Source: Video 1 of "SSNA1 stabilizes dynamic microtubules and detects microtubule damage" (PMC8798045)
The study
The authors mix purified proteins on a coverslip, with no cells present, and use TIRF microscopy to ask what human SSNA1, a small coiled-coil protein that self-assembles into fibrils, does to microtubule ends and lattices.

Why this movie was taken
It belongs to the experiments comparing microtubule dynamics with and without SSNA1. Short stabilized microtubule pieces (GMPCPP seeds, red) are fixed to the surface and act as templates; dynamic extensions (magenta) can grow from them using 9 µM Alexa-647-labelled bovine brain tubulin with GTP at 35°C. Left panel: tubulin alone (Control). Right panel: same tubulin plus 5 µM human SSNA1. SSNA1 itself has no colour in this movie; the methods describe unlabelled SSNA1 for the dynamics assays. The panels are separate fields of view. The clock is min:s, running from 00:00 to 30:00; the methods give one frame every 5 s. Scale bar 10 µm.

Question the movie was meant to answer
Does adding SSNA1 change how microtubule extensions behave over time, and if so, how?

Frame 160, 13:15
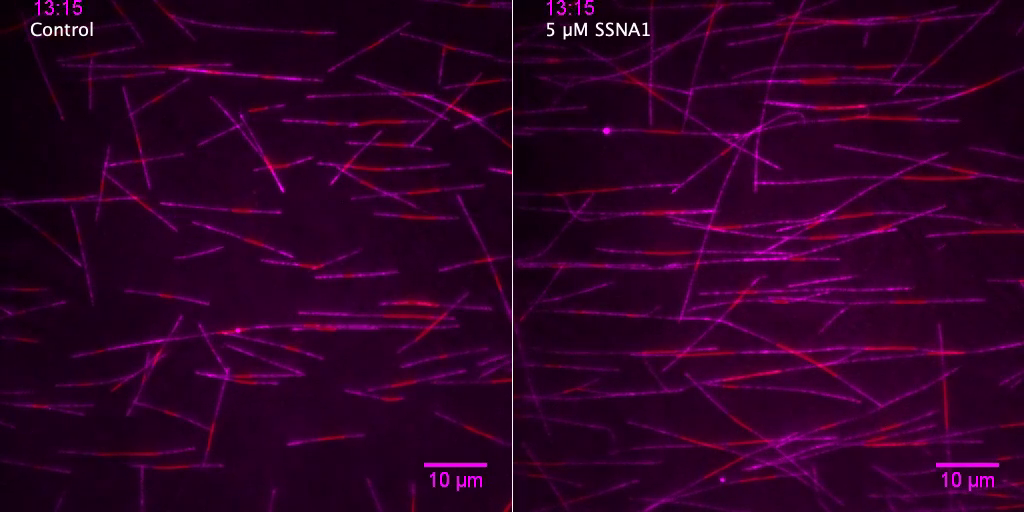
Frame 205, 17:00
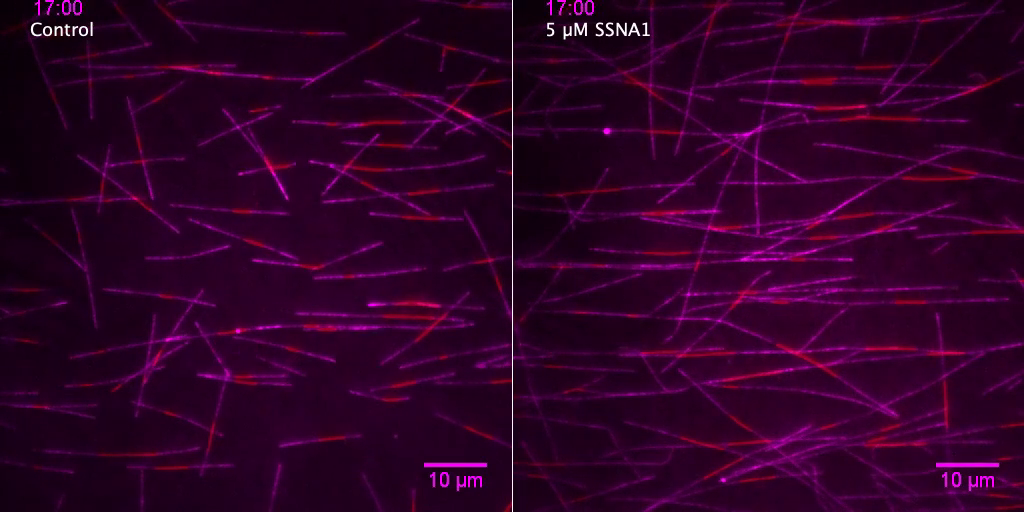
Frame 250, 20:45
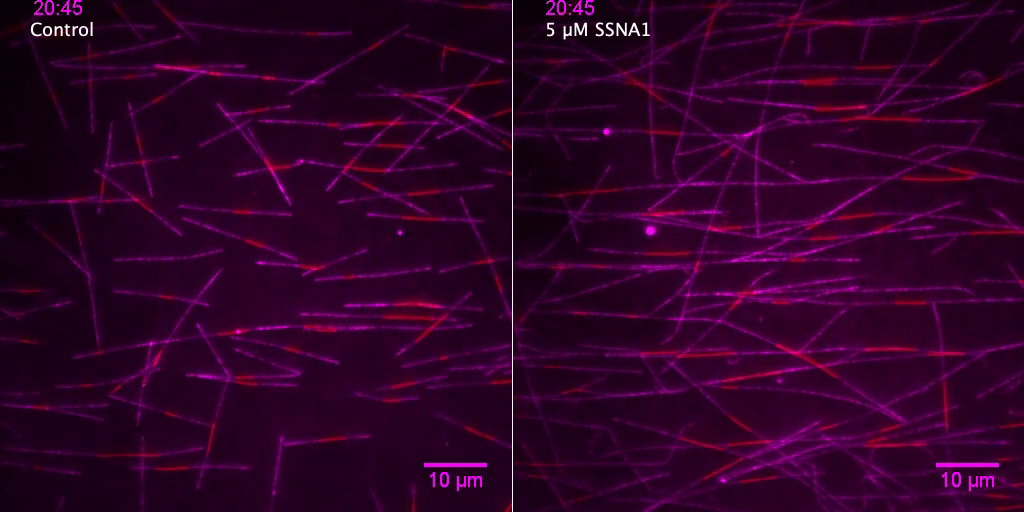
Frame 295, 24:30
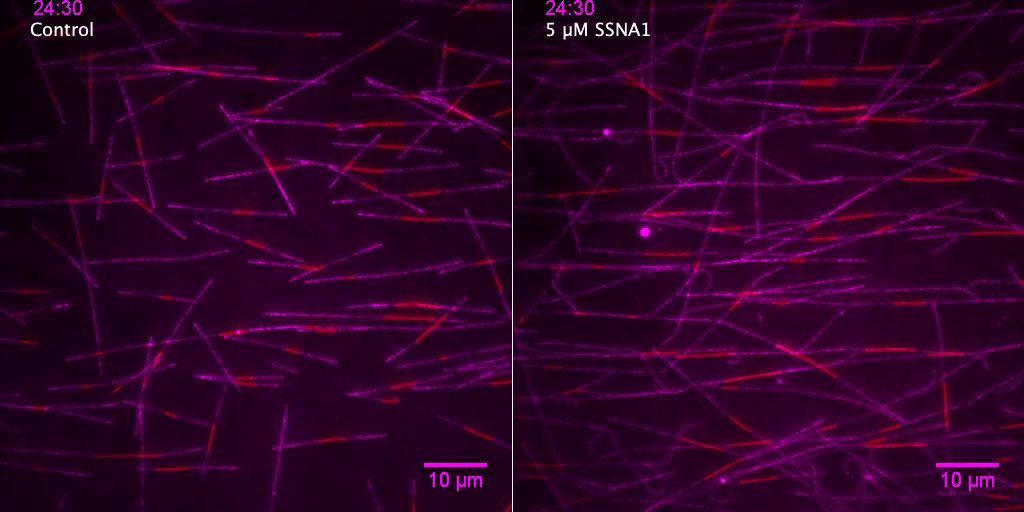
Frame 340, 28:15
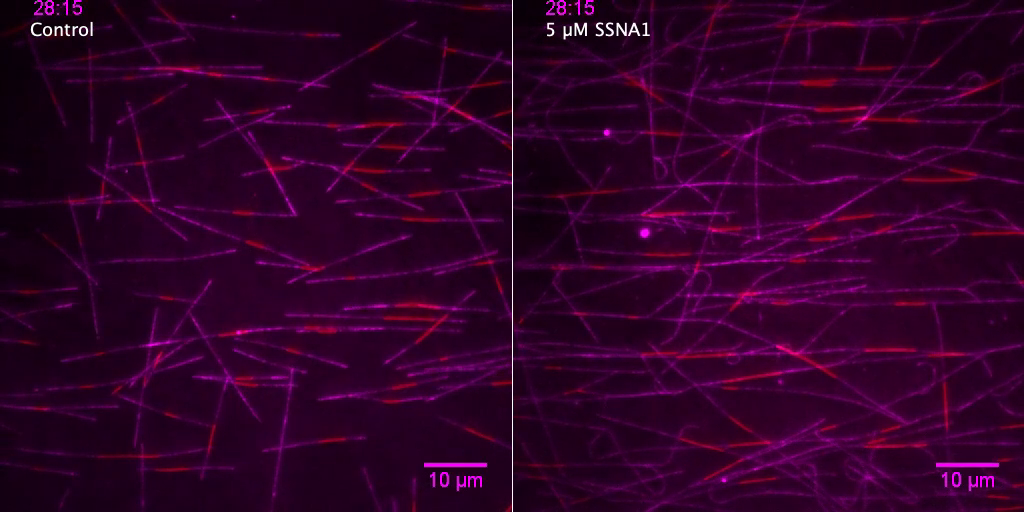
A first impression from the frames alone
Microtubule ends grow into hooks and loops with SSNA1. Seen: from about 12:00 single tips turn into hooks. After about 21:15 one straight extension ends in a closed loop, and another end adds several micrometres along an arc (frames 268 to 340). The curls are roughly 1.5 to 3 µm across and persist to 30:00. Established: an intact microtubule is far too stiff to bend this tightly without sustained force, and no motors are present. Inference: tubulin is being added to a different lattice, such as an open sheet or a reduced number of protofilaments held by SSNA1, or SSNA1 on one side imposes curvature. The shape is laid down during growth rather than produced by later buckling.

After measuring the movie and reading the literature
SSNA1 makes growing microtubule ends curl
With the protein SSNA1 present, some microtubule tips lay down new filament in tight arcs and loops instead of straight lines (five of five arcs followed grew this way); this is real, but the authors already reported and measured the curling.

What cannot be tested here comes first: the movie has no SSNA1 colour and no structural resolution, so the cause of the curls, whether open sheet, fewer protofilaments or one-sided strain, stays inference.

The hooks and loops themselves are real. At 24:30-29:50 the SSNA1 field has 10-17 segments turning more than 60° within 4 µm, against 0-2 in the control, from one field of each; earlier there is no clear excess. One straight extension turns from about 19:30 and closes into a teardrop loop by 25:45; others draw arcs of about 1.8-3.4 µm radius, generally larger than the first reader's 1.5-3 µm width. Duplicates, splices and drift do not explain them.

The reader's main inference holds for every arc followed. Along the final traces of five curls, tubulin appears progressively from one end in 5 of 5, apart from bins already lit by crossing filaments and one small inversion; once laid down the arcs barely move. So the shape is deposited during growth, not produced by later buckling, though surface contact could still steer a growing tip. One detail was wrong: the arc beside the steep microtubule's seed is the continuation of a diagonal extension passing there.

Several measurements cut the other way. At equal polymer length but an earlier time, SSNA1 and control have equal curved fractions. The initial dimness of one loop is not shared by all curls and may be height above the glass. Curls repeat in 1 of 2 other movies opened: Video 2 has many, bright with SSNA1; Video 3, with half the SSNA1 and ending sooner after wash-in, shows none in the frames viewed.

It is not new. The paper says ends grown with SSNA1 become highly curled over time, cites this movie, traces 17 curls, finds no link between SSNA1 intensity and curvature, and concludes that SSNA1 induces curling at growing ends. Its discussion raises incomplete tubules and protofilaments leaving the lattice. A later SSNA-1 structure paper gave no passage on curling; Basnet 2018 could not be opened.

What is left is small: the frame-by-frame check, and a hint that four curling ends elongate at about 10-17 nm/s, near normal plus-end growth, while the paper's median end has nearly stopped. Two ends, A and F, slowed as they bent, and the curls were selected, so I give that little weight. Kymographs along all curls in the authors' 60-minute two-colour data would settle it.

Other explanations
1. One-sided SSNA1 fibril strain on an otherwise complete tube: about 30%, not separable here. For: SSNA1 forms fibrils, some bent themselves, and coats ends. Against: no intensity-curvature correlation.
2. Buckling, flow or surface bending of finished tubes: about 8%. For: tips touch neighbours and A closes onto an arriving filament. Against: 5 of 5 arcs fill progressively and then do not move; C curls in open space; control lacks them. Surface contact steering a growing tip is not excluded.
3. Curls follow only from longer or older polymer: under 10% alone. For: SSNA1 at 10:15 (840 µm) and control at 30:00 (835 µm) have equal curved fractions, 0.9-1.0%. Against: control at 30 min is equally old and straight, and arcs rise after SSNA1 length plateaus.
4. Branch nucleation: about 10% for C, which leaves a diagonal microtubule, and open for D, whose base lies among other filaments; B is a passing tip. The authors report no branching.

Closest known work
PMC8798045 (opened; source, nearest): same phenomenon and same movie. Left over: only the time-resolved check that 5 of 5 arcs are deposited during growth, and the control-matched count.
PMC12350680 (opened, passages by keyword): SSNA-1 structure, self-assembly, lattice-splitting branching; no passage on microtubule curling found.
PMC6330057 (Basnet 2018): could not be opened; per the source it reports protofilaments guided away from the mother microtubule, with GMPCPP and much higher SSNA1.
PMC7048138 (not opened, abstract start only): Toxoplasma doublecortin protein and strongly curved tubulin fibres; an analogy.
PMC8713758 (not opened, abstract start only): stabilizer-induced lattice defects; no curl claim checked.

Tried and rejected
Pixel-curvature fraction: noisy at crossings; replaced by net-turn counting. B nucleated at the seed: rejected. Splice at 22:15-22:20: not seen. My first speed estimate of over 20 nm/s for B: withdrawn after finer kymographs gave about 17. Protofilament number from brightness: not decidable (TIRF height, crossings, compressed 8-bit video). Circle fit for A: poor (rms 0.41 µm).

